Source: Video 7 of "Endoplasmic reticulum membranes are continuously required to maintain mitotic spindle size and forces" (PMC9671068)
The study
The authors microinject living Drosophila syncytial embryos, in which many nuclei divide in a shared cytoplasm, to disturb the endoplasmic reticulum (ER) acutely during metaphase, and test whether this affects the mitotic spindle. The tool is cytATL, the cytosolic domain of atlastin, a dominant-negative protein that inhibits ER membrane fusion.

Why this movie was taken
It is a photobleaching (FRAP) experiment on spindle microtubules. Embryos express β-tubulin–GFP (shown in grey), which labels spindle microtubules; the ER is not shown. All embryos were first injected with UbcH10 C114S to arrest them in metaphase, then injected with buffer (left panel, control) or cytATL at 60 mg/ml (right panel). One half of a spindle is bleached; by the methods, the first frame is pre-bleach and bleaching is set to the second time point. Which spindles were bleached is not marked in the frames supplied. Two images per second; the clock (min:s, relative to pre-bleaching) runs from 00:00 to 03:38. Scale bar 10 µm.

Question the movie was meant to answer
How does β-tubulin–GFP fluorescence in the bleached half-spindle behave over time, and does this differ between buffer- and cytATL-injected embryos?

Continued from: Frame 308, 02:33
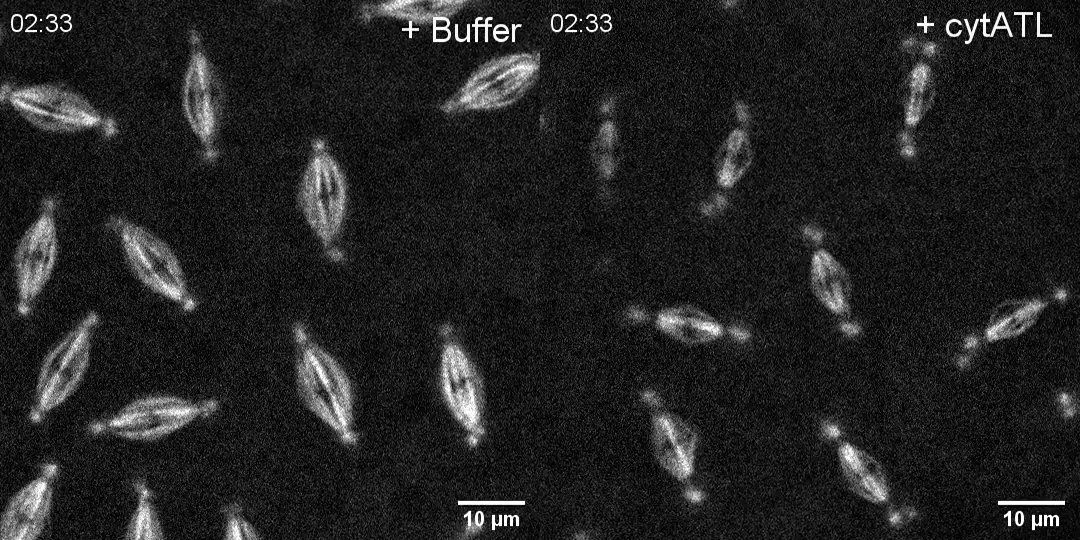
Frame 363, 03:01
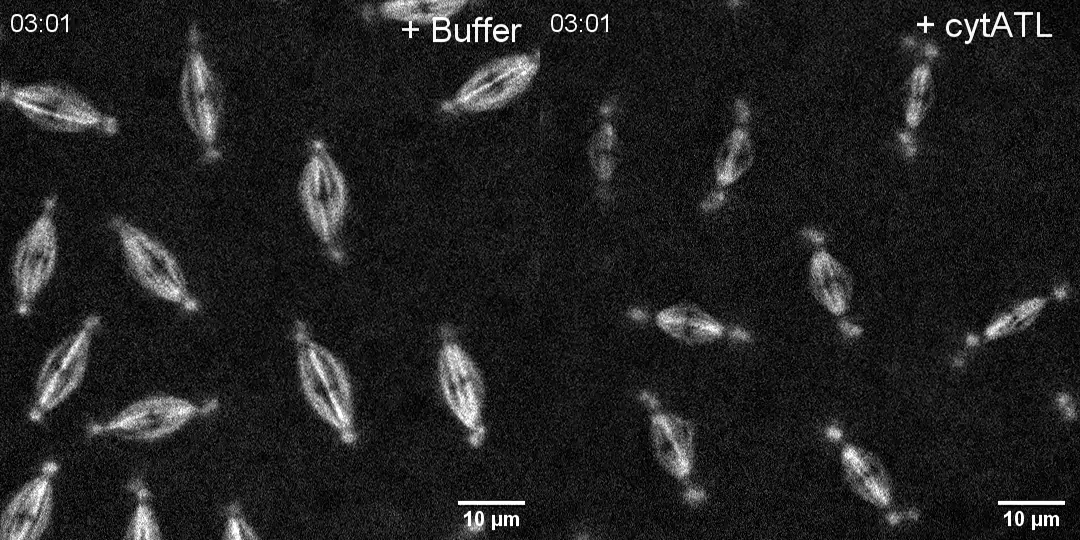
The spindle bodies remain in balanced arrest in both embryos, with no lasting change in length over these 28 s. Bundles sharpen and soften in unbleached spindles as well as bleached ones, so they report no late recovery phase.

Centrosome attachment looks like a difference of degree, which qualifies the earlier contrast. A few buffer centrosomes also sit slightly beyond the tapered pole, joined by a thin neck of tubulin, whereas most cytATL centrosomes stand off across wider, fainter gaps. The cytATL arrangement is still progressing: at the spindle nearest the side of the embryo, one pair of foci widens from about 3.0 to 3.8 µm in this interval, mainly because the outer focus moves away along the axis and dims.

Loss of dynein is reported to detach centrosomes from their place near the nucleus in flies (cited in PMC10690056), so weakened anchoring is one route by which a disturbed ER could leave the body bipolar but its centrosomes loose. Without ER or motor labels this remains a guess, and the shorter body could itself widen the gap.

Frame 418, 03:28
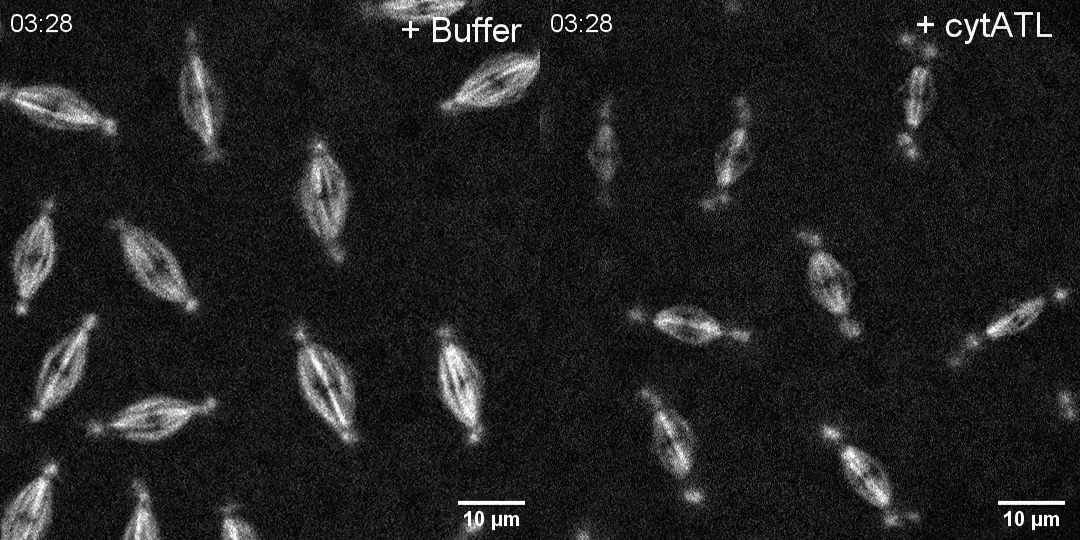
The spindles remain in metaphase arrest in both embryos: over these 27 s no spindle elongates, and the differences between half-spindles are no larger where one half was bleached. Label is well mixed, so the answer rests on the first 45 s or so, when buffer and cytATL halves refilled along nearly the same course.

The poles vary more than the bodies. In one buffer spindle, bundles that reached almost to the centrosome now converge short of it, leaving a rounded spot beyond a thin neck or faint gap for the last several seconds. This could be tilt, or bundles shifting at the pole, but it again makes centrosome spacing a difference of degree.

The paired cytATL foci part further: two pairs now lie about 4 µm apart and a third about 3.3 µm, and a pole that looked like a single blob now shows two foci. Because several pairs have widened steadily over minutes, slow separation is likelier than an existing pair rotating into the focal plane. Without a centriole marker, the identity of the foci is not established.

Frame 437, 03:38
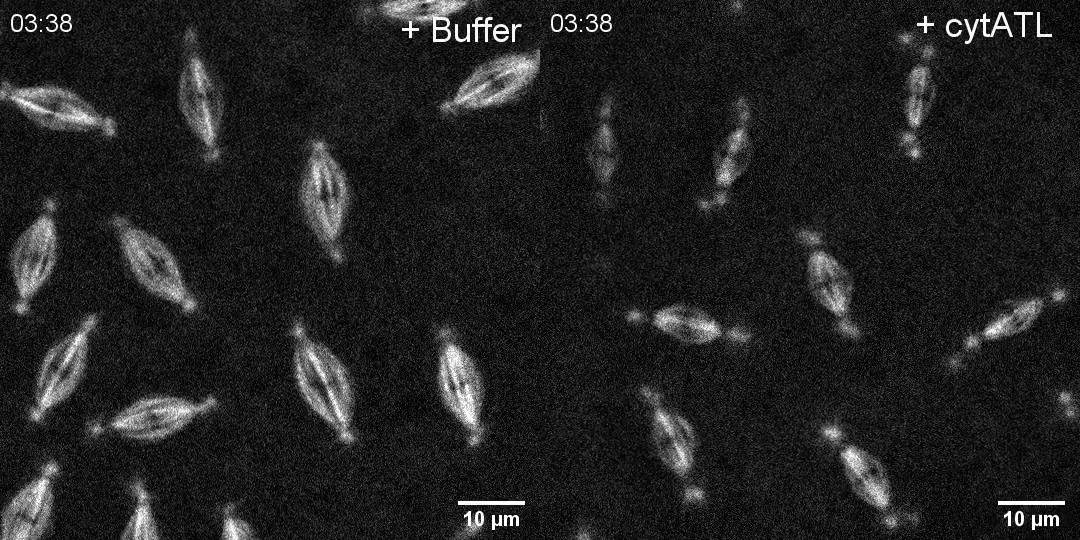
The spindles end the movie in the same metaphase arrest, with no lasting change in body length or shape over these last 10 s. Bundles and poles brighten and fade in both embryos, bleached or not. The paired foci at the cytATL poles do not part measurably in so short a time, but they end farther apart than they began: the two widest pairs have gone from about 2 to 4 µm, and a third from about 1.6 to 3.2 µm, while a clear pair at one buffer pole showed no such steady widening.

Taken together, the bleached halves regained half their tubulin signal in about 12–15 s and nearly all of it within about a minute, starting at the centrosomes and the equator and finishing in the pole-side body. Local subunit exchange explains this better than slow flux. The course was nearly the same with buffer and cytATL, so the narrow cytATL body and distant, splitting centrosomes are more likely to reflect altered assembly, size control or pole anchoring, perhaps through the disturbed ER, than frozen microtubules. With the ER unlabelled, this movie cannot show that link.

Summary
Each spindle is a metaphase array held by the UbcH10 C114S block, with a constant shape but constantly replaced microtubules. Before bleaching, buffer spindles were full and tapered, with bodies about 13 µm long. The cytATL bodies were narrower and about 9–10 µm long, with centrosomes set off from the poles.

At the second frame (clock still 00:00), one half of five spindles lost its β-tubulin–GFP signal. By 00:03 tubulin was reappearing at the bleached centrosomes, and by 00:09 faint fibres spanned the bleached halves. Corrected with unbleached neighbours, the halves held about 36–40% of their starting signal at 00:09, 57–65% at 00:17, 73–82% at 00:28 and 82–96% at 00:45. Centrosomes and the equatorial side led; the body just short of the pole came last. This fits local microtubule growth and shrinkage much better than slow poleward flux, which may add to the pole-side lag.

By about 01:00 the bleached spindles matched their neighbours. From then until 03:38 the bodies kept their form and no spindle entered anaphase, while paired foci at several cytATL poles slowly moved apart.

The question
The bleached half-spindles recover in both embryos, reaching half of their starting signal in about 14.5 s in both buffer spindles and about 12–13 s in the three cytATL spindles, and nearly all of it within about a minute. There is no large unrecovered fraction. cytATL neither blocks nor delays recovery here.

The second frame to about 00:45 carries the evidence; later frames show only the plateau. Two buffer and three cytATL spindles, one embryo each, with dimmer cytATL signal and one pre-bleach frame, could still hide a small difference. Several embryos are needed to exclude it.

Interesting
1. Paired foci at cytATL poles spread apart. Two pairs go from roughly 2 to 4 µm and a third from 1.6 to 3.2 µm, with the outer focus moving away while the inner one stays near the body. A pair at one buffer pole stays near 1.5–1.8 µm for nearly all of the movie. Centrosomes may be splitting despite the arrest, or this embryo may have been arrested longer. In the study's Video 8, a single cytATL spindle also develops paired foci after about 8 min. Separation is well supported; its cause is unknown. Image a centriole marker in 3D, matching arrest times.

2. The cytATL body is about a quarter shorter than in buffer, but centrosome spacing is only about a tenth less (roughly 15 against 17 µm). Body size and centrosome position may be controlled separately. In Video 8 one cytATL spindle starts full with close centrosomes and becomes narrow and detached over 10 min, which argues against a fixed difference between embryos. Short spindles also follow ER over-accumulation after Rab1 loss (PMC10690056). The geometry is fairly certain, the mechanism is not. Measure both before and after injection, alongside ER and dynein markers.

3. All five surviving halves dimmed by about 10–17% relative to neighbours within 10 s, then four of the five regained neighbour level within about a minute. Bleached dimers probably mix first within the spindle and are then diluted by the cytoplasm; stray bleaching explains some of the initial drop. Whether membranes slow that escape is untested. Bleach beside spindles, and track soluble tubulin with and without cytATL.

